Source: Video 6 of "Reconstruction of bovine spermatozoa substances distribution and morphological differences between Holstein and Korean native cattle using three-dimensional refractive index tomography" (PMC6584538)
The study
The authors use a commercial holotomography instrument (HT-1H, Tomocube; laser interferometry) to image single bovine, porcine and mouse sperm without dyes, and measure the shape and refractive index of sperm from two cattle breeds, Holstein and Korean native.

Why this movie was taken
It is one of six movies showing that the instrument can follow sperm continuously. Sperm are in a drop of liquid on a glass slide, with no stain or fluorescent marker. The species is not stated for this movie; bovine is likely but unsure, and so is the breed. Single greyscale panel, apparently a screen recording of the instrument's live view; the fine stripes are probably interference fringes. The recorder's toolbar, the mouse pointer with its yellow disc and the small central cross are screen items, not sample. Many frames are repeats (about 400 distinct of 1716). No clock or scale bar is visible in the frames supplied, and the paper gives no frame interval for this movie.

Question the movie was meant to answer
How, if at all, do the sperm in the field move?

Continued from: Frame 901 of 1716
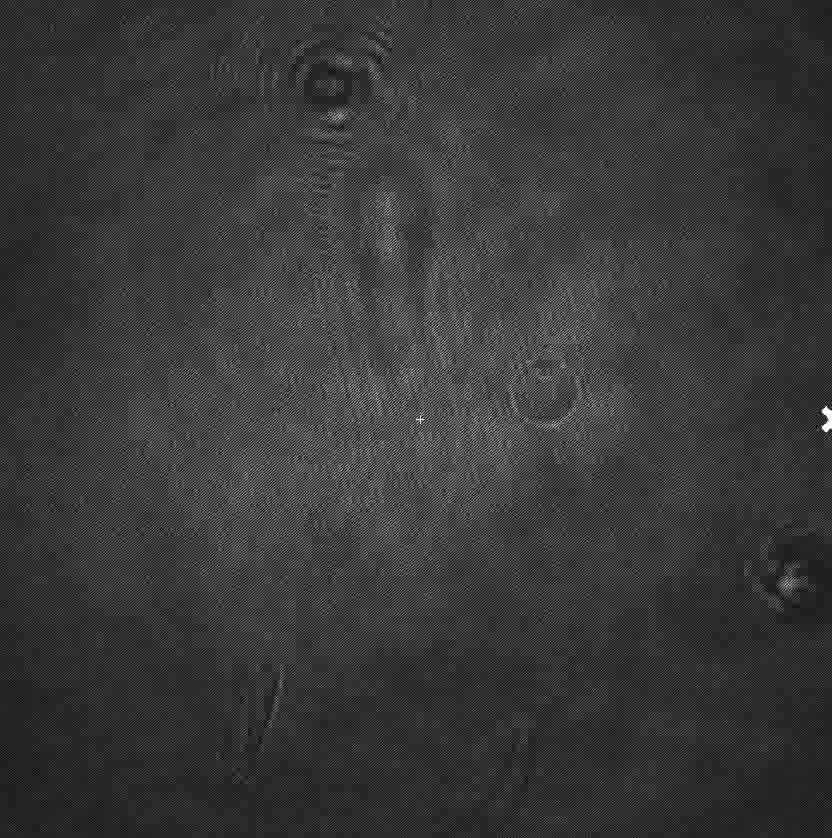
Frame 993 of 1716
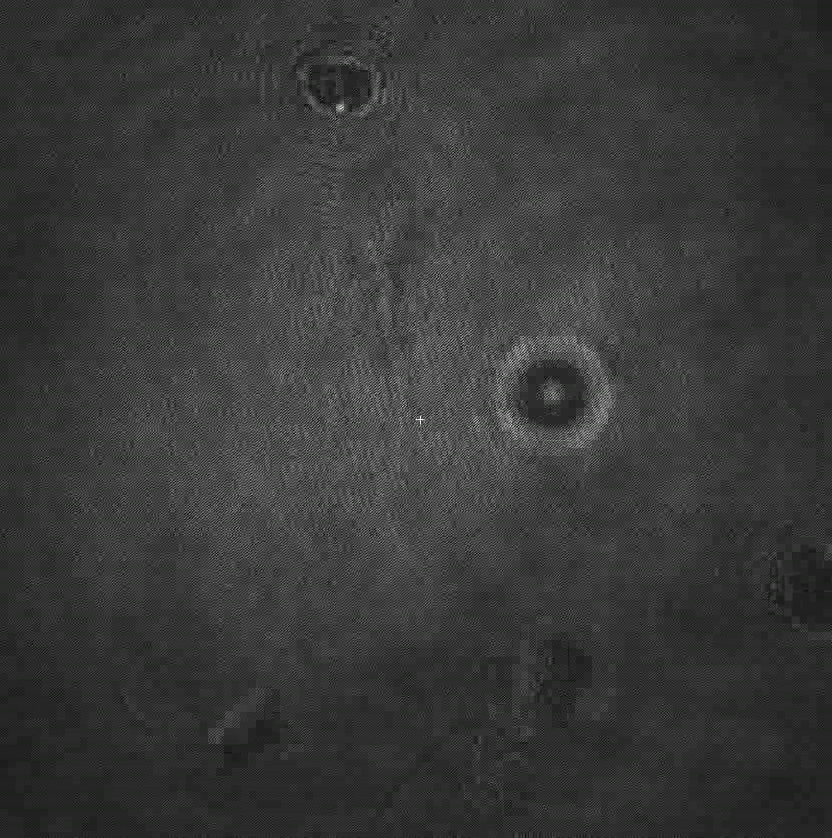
The two separate sperm rock and turn below the round body, neither swimming away. The folded one shows a slim profile that tips from steep to nearly level, blurs, then returns steep but leaning the opposite way, shifting by about a head length. Its neighbour shows steep strands that fade, then two flagella that meet at one point, one sweeping out in a long arc. The fork stays with this cell although the folded sperm is now well apart, so the second strand cannot belong to that neighbour. A double tail, or a partner stuck at its head, is the best explanation; the independent sweep makes blended strokes unlikely. Dynein-driven bending is probably turning both cells without useful thrust.

The blurred elongated shape near the ringed object stays in place while streaks swing behind it, so it is probably a third, out-of-focus sperm with its flagellum beating.

The final change is almost certainly refocusing, because the round body gains a dark centre and bright halo as the ringed object sharpens. The sperm had been sharp in roughly the round body's plane, consistent with cells held near glass, though the surface is not seen.

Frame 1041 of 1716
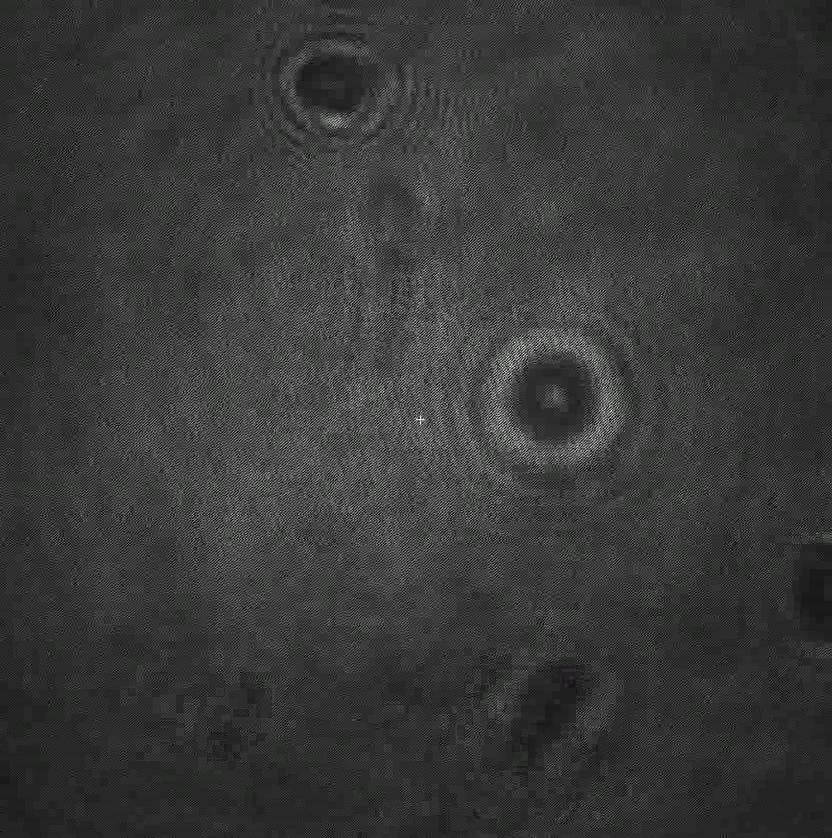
The sperm keep working in place while the operator focuses farther from the two lower cells, as the round body's widening halo confirms. The one nearer the round body is now a dark, defocused patch, yet it turns from upright to tilted, breaks into two lobes and becomes tilted again at the same spot. Defocus alone should not reorient it, so its tail is probably still rocking or rolling it. Its neighbour changes from a tilted profile to a long fringed arc, probably a bent flagellum diffracting out of focus, and then fades; whether it left cannot be judged.

The suspected sperm near the ringed object briefly shows a slim, slightly kinked strand that swings from oblique to upright, strengthening its identification as a motile cell. An oval patch with strands trailing below then replaces it, possibly a head rolled toward face-on, although further refocusing could broaden it too. This cell sharpened near the ringed object's focus, so the sperm probably occupy different depths, and not all need share one glass surface. None visibly swims away.

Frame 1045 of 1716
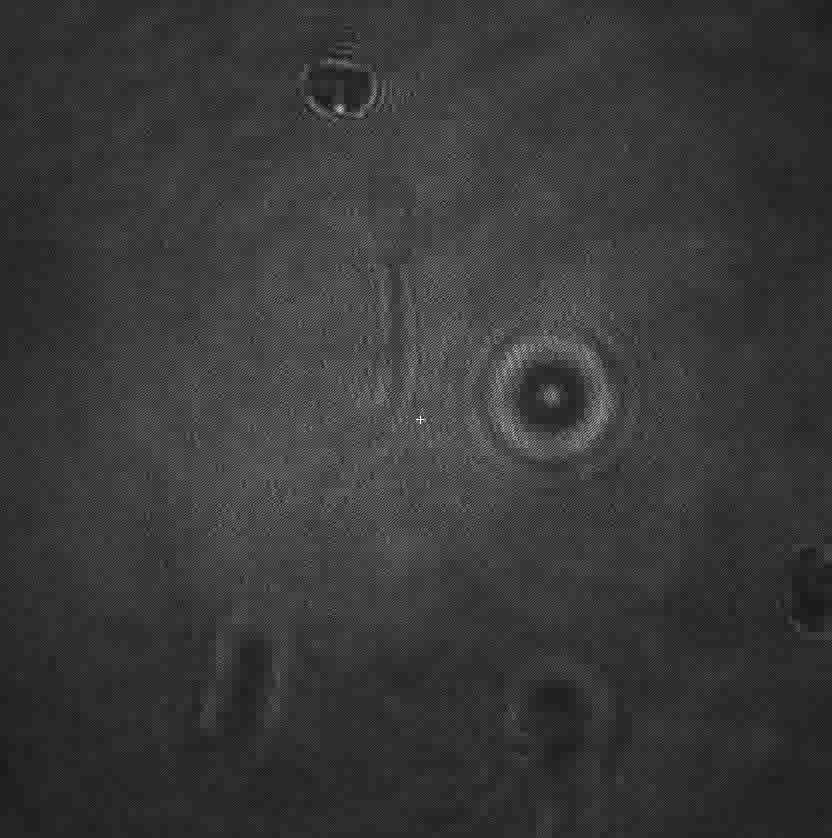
The two lower sperm are still present and have changed posture, although the operator is refocusing again: the round body's halo narrows and the ringed object sharpens. The cell that had faded returns as an upright, elongated patch in its old neighbourhood, so it had probably not swum away; it had gone out of focus or rolled into a low-contrast view.

Its companion changes from a tilted, elongated patch to a compact, nearly round one with faint strands below. Because its neighbour stays elongated at the same focus, blur alone is a weak explanation. This head has probably tipped partly end-on or rolled under torque from its bending tails, without leaving its spot.

Near the ringed object, the third sperm's layout becomes clear: a faint oval head lies toward that object, and a sharper, upright strand continues from its rear. At this focus the flagellum is crisper than the head, so head and tail sit at slightly different depths, as they would in a sperm tilted to the focal plane. No cell makes clear progress.

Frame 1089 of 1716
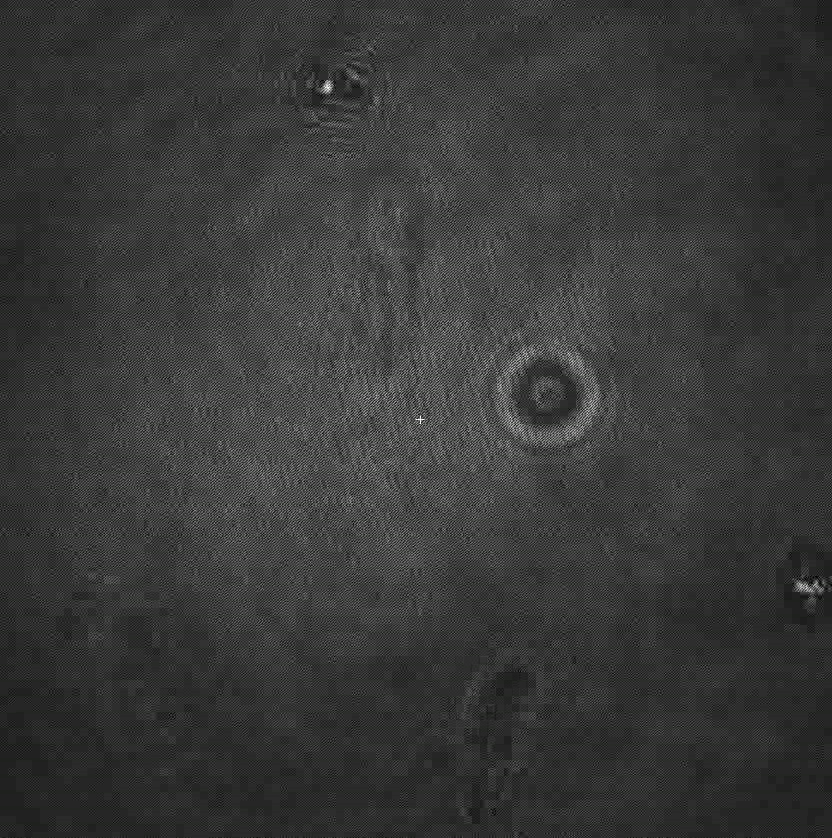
The three sperm are still driving themselves, and one may be leaving. The lower cell farther from the round body tilts, then fades, and its faint remains end up farther from its companion while the round body stays put. That could be slow swimming out of focus, although compression residue blurs the path.

Refocusing partway explains some of the changes, but the round body then looks steady while the other two heads still reshape. The companion goes from a slim, tilted profile to a round head with two strands diverging from its rear, then to a narrower, hooked one. The flat head is probably rolling between edge-on and face-on, and the fork, again joined to a single head outline, is best read as two flagella.

Near the ringed object, the third sperm's oval head sharpens as the focus shifts, with its flagellum trailing behind. At nearly constant focus that flagellum then swings aside and back while the head hardly moves, so the cell beats with little net travel, perhaps held at its head.

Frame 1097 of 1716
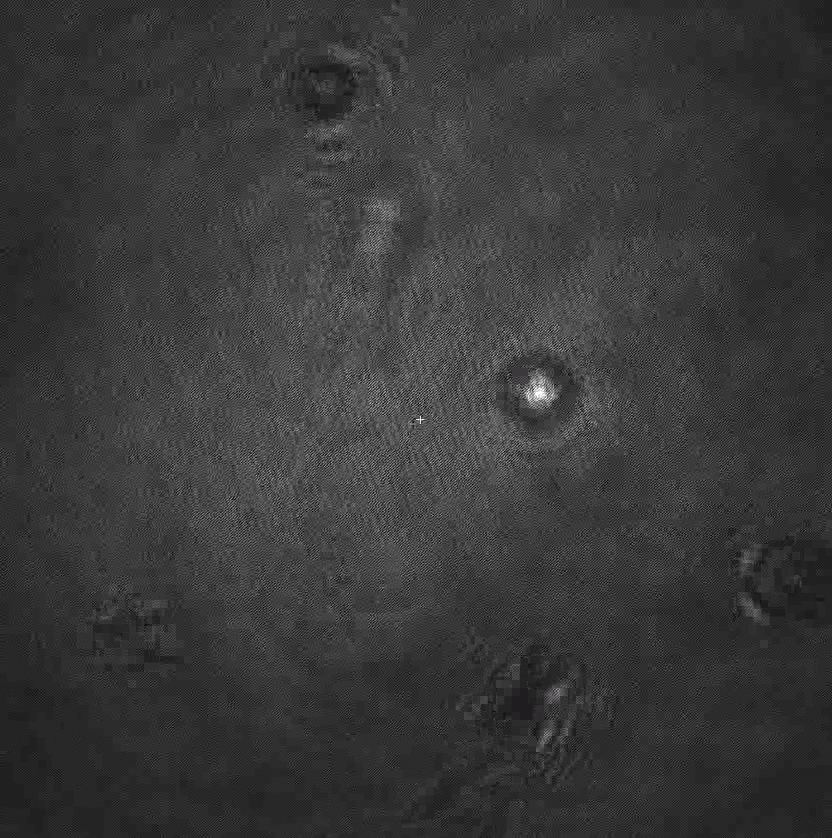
The sperm are still beating, and the one I thought might be leaving is still here. At steady focus, the lower cell farther from the round body reappears as a crisp, compact profile where its faint remains lay, now with a long, thin flagellum trailing back toward its companion. Its fading was therefore probably head roll or a tilt out of focus. Its shift away from the companion looks real, and the trailing tail fits thrust in that direction, but it has not swum clear.

During the same steady spell, its companion opens from a narrow hook into a broad, tilted oval with a strand leaving its rear, as a flat head rolled toward face-on would look. The third sperm gives its clearest view yet: an oval head narrows to a probable neck, and the flagellum behind it curves aside. Asymmetric dynein sliding probably produces that bend and the torque that rolls the heads.

Refocusing then brightens the round body's centre and blurs the ringed object, so the sperm's final patches and reversed contrast cannot be read as movement. No cell swims clear.

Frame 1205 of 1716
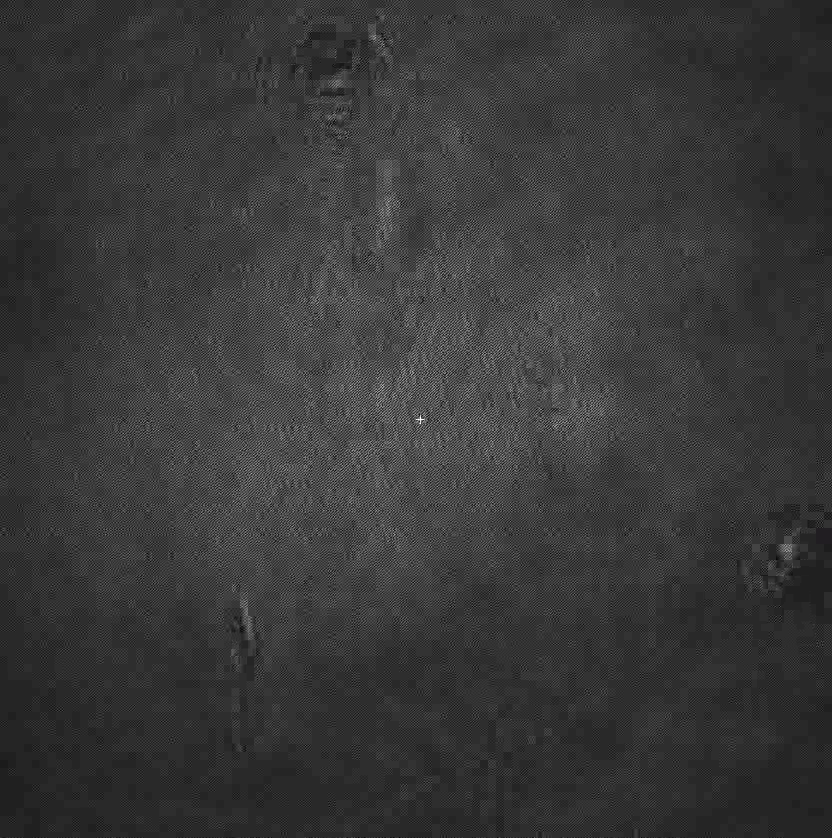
The lower sperm farther from the round body is roaming through a wider path than I recognised. Its profile appears in turn nearly level, steep and tilted at places up to about two round-body diameters apart, moving out and back while the round body stays put. Only one such profile is present in any view, so a single cell shuttling is more likely than two cells alternating. Thrust from a flagellum folded back beside the head would keep changing direction as the cell rolls, which would carry it to and fro without sustained travel; a loose tether could do the same. "Rocking in place" was too narrow. It ends as a slim, steep profile with a faint strand behind.

Its companion goes from tilted to upright, then shows a sharp tilted edge before nearly vanishing, as continued head rolling would produce, with no clear departure.

Refocusing also occurs: the round body loses its bright centre and almost disappears, as a transparent object can at focus, while the lower sperm sharpen. That again places them near its depth. The third sperm keeps its place, with faint streaks shifting behind it. The final shared shift is probably stage movement.

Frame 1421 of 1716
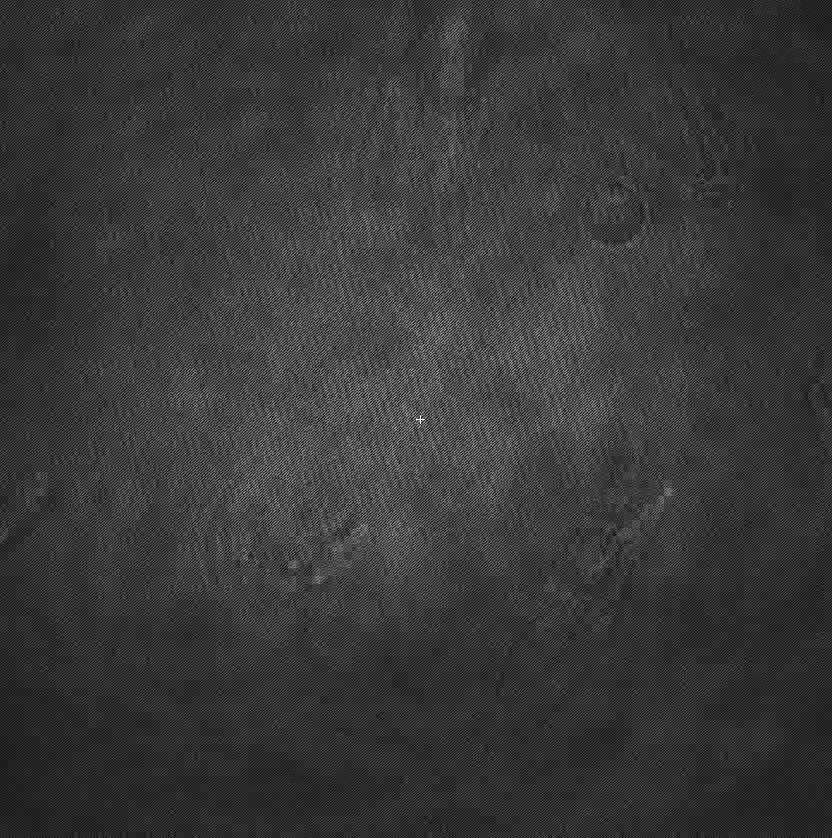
A sperm swims into the field past the round body. It enters at the far edge, nears the round body as a hooked cell with a slim head beside a curved tail, then lies beyond it as a sharp V, point first, with both arms trailing. The round body is steady, so its flagellum has carried it nearly three round-body diameters. It too seems folded: the bend leads, as in mouse hairpin sperm that progress backward [PMC9941515].

The stage moved earlier, carrying the ringed object out of view. Afterward the focus is steady and both residents are plain. The folded one shows an oval or slim head, a short stretch to a bright turn, and a flagellum running back beside the head, as a midpiece bend would; it turns repeatedly without straightening. The companion shows one head, edge-on or oval, with two flagella that cross, spread and swing to different angles.

Both keep roughly their places relative to the round body, so their beating yields mainly turning. The third, blurred sperm's tail curves from side to side beyond them. A slim structure entering at the opposite edge is probably another sperm.

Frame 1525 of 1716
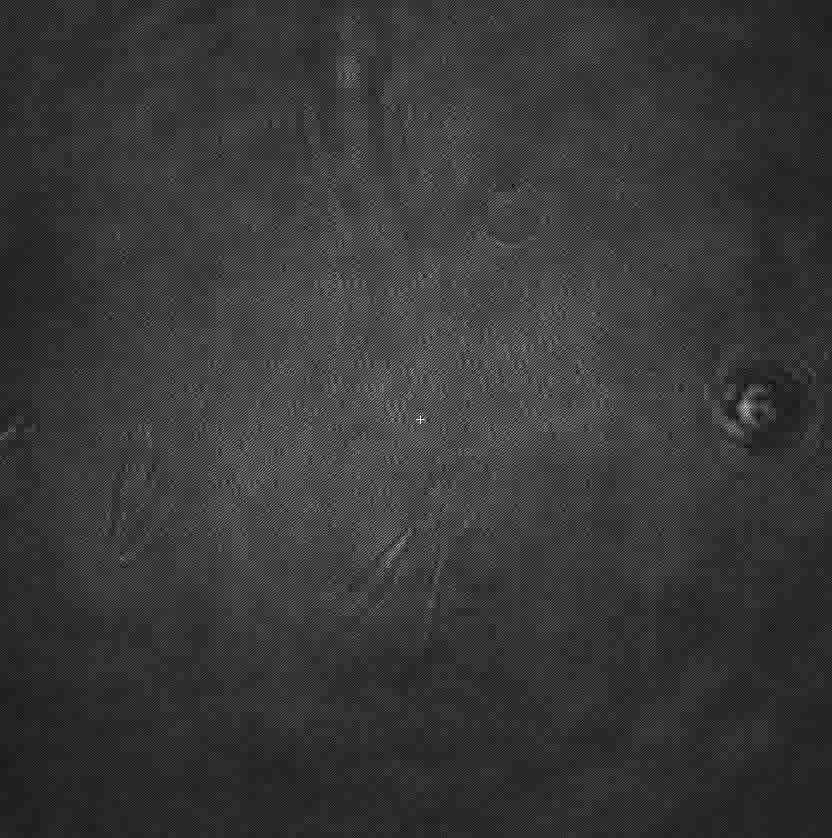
The folded swimmer keeps travelling. Around a stage shift, its V closes to a slim profile beside the round body, becomes upright, then shows an oval head beside the bend, and finally reaches the bright object as a curved, tapering body before fading there. Measured against the round body it covers about two diameters along a turning path, without straightening. Its beat therefore propels it despite the bend; whether it left the focal plane or passed behind the object is not seen.

The companion's head rolls between a broad oval and a slim edge, with two flagella diverging from its rear in most clear views. They spread to opposite sides, lie nearly parallel, then fan out, and extra fine lines beside them are probably fringes from an out-of-focus tail. Two flagella fit better than one tail recorded at several positions.

Its neighbour, the folded resident, swings widely: its flagellum appears as a long S, then wraps into a ring with a bright centre, then makes a hook, and a V returns. The bend opens more than usual here, so it is flexible to some degree. Another bright tip appears at the nearest field edge, unidentified.

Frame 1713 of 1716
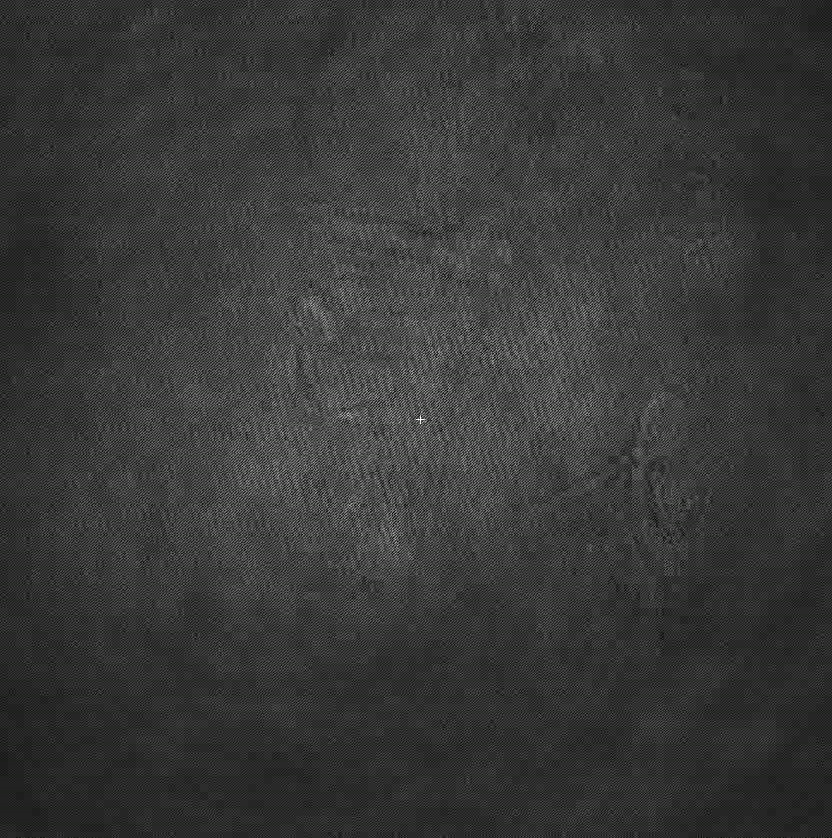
A sperm swims steadily into the field with an ordinary build: one oval head leads and one unfolded flagellum trails. It enters at the edge, partly during a stage shift. Then, while the round body stays put, it advances view by view by about three and a half round-body diameters along a gently turning path. Bends travelling along its flagellum probably supply the thrust, though the wave itself is not resolved.

The residents turn with little travel by comparison. The folded one shows its head inside a broad loop of its own tail, then a crisp, slim head with the tail doubled back beside it, and holds that hairpin in view after view. The companion again shows one head with two flagella, spread, parallel or crossed; its three-armed outline is simply the head and both tails. The contrast suggests that tail architecture, more than a lack of beating, limits the residents, though attachment could contribute.

At the end the swimmer, the forked cell and a hook like the folded sperm all reappear displaced the same way as the round body fades. That is probably a last stage movement caught mid-refresh, not a sudden swim.

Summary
Each sperm is a self-powered cell: in its axoneme, ATP-fuelled dynein slides microtubule doublets, and their anchoring turns sliding into bending. That mechanism is known from other work; this movie shows only its results. Two residents can be recognised from beginning to end. One has its flagellum folded back beside its head in a hairpin with a bright point at the turn; the other has two flagella leaving one head. From frames 1–41 both rock, roll and turn against a still round body. Between frames 85 and 109 a blurred sperm swims past, while the folded cell moves away and returns by frame 133. They then lie side by side, their tails crossing, until about frame 817, and are separate by frame 889. A third, blurred sperm beats in place at another depth. From frames 1369–1477 a second folded sperm travels past the round body, and from frames 1585–1705 a sperm with a single, unfolded tail swims steadily. Stage moves (from about frame 826) and refocusing (from about frame 993) explain other changes.

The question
The sperm do move, in two ways. The residents beat, roll and reorient with little net travel; the folded one shuttles over two or three round-body diameters (frames 97–133 and 1105–1204) but never leaves. At least three others travel while the round body is still: one crosses about seven round-body diameters head first (frames 85–109), one folded cell covers nearly three and then about two more along a turning path (frames 1369–1465), and one advances about three and a half, head first (frames 1585–1705). Beat frequency, wave direction and speed cannot be measured, since the movie has repeated frames, compression, no usable clock and no scale bar. Whether the residents were also attached to glass is unresolved.

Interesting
First, the folded sperm keep their hairpin through many postures, so it is probably a midpiece deformity, not a beat stroke; I am fairly confident. Distal midpiece reflexes averaged about 3% in one survey of Brahman bull ejaculates [PMC12371937]. Mouse sperm lacking ODF4 have hairpin flagella with a retained droplet, an immotile midpiece and a beating principal piece, and progress backward [PMC9941515]. The bend-first travel here fits that, and the bright turn may be trapped cytoplasm, which is a guess. In that study low osmolarity also favoured hairpins in normal sperm, so varying osmolarity would test whether the fold was acquired in the drop.

Second, a fork recurs from one head in most sharp views (for example frames 25, 505, 709, 1345, 1513), and its two strands often differ in curvature and focus. Sharp views of single sperm in three companion movies showed no such fork, so blended stroke positions are unlikely. A double-tailed sperm is my leading reading, with moderate confidence; two sperm stuck at the head remain possible. Fixing this cell and labelling tubulin and DNA would count tails and heads.

Third, the sperm with one unfolded tail made steady progress in the same drop where both misshapen residents mainly turned. Abnormal tail architecture is the simplest explanation, but loose, reversible attachment, known in mouse sperm [PMC4354980], could add to it. Non-stick glass and high-speed tracking would separate the two.

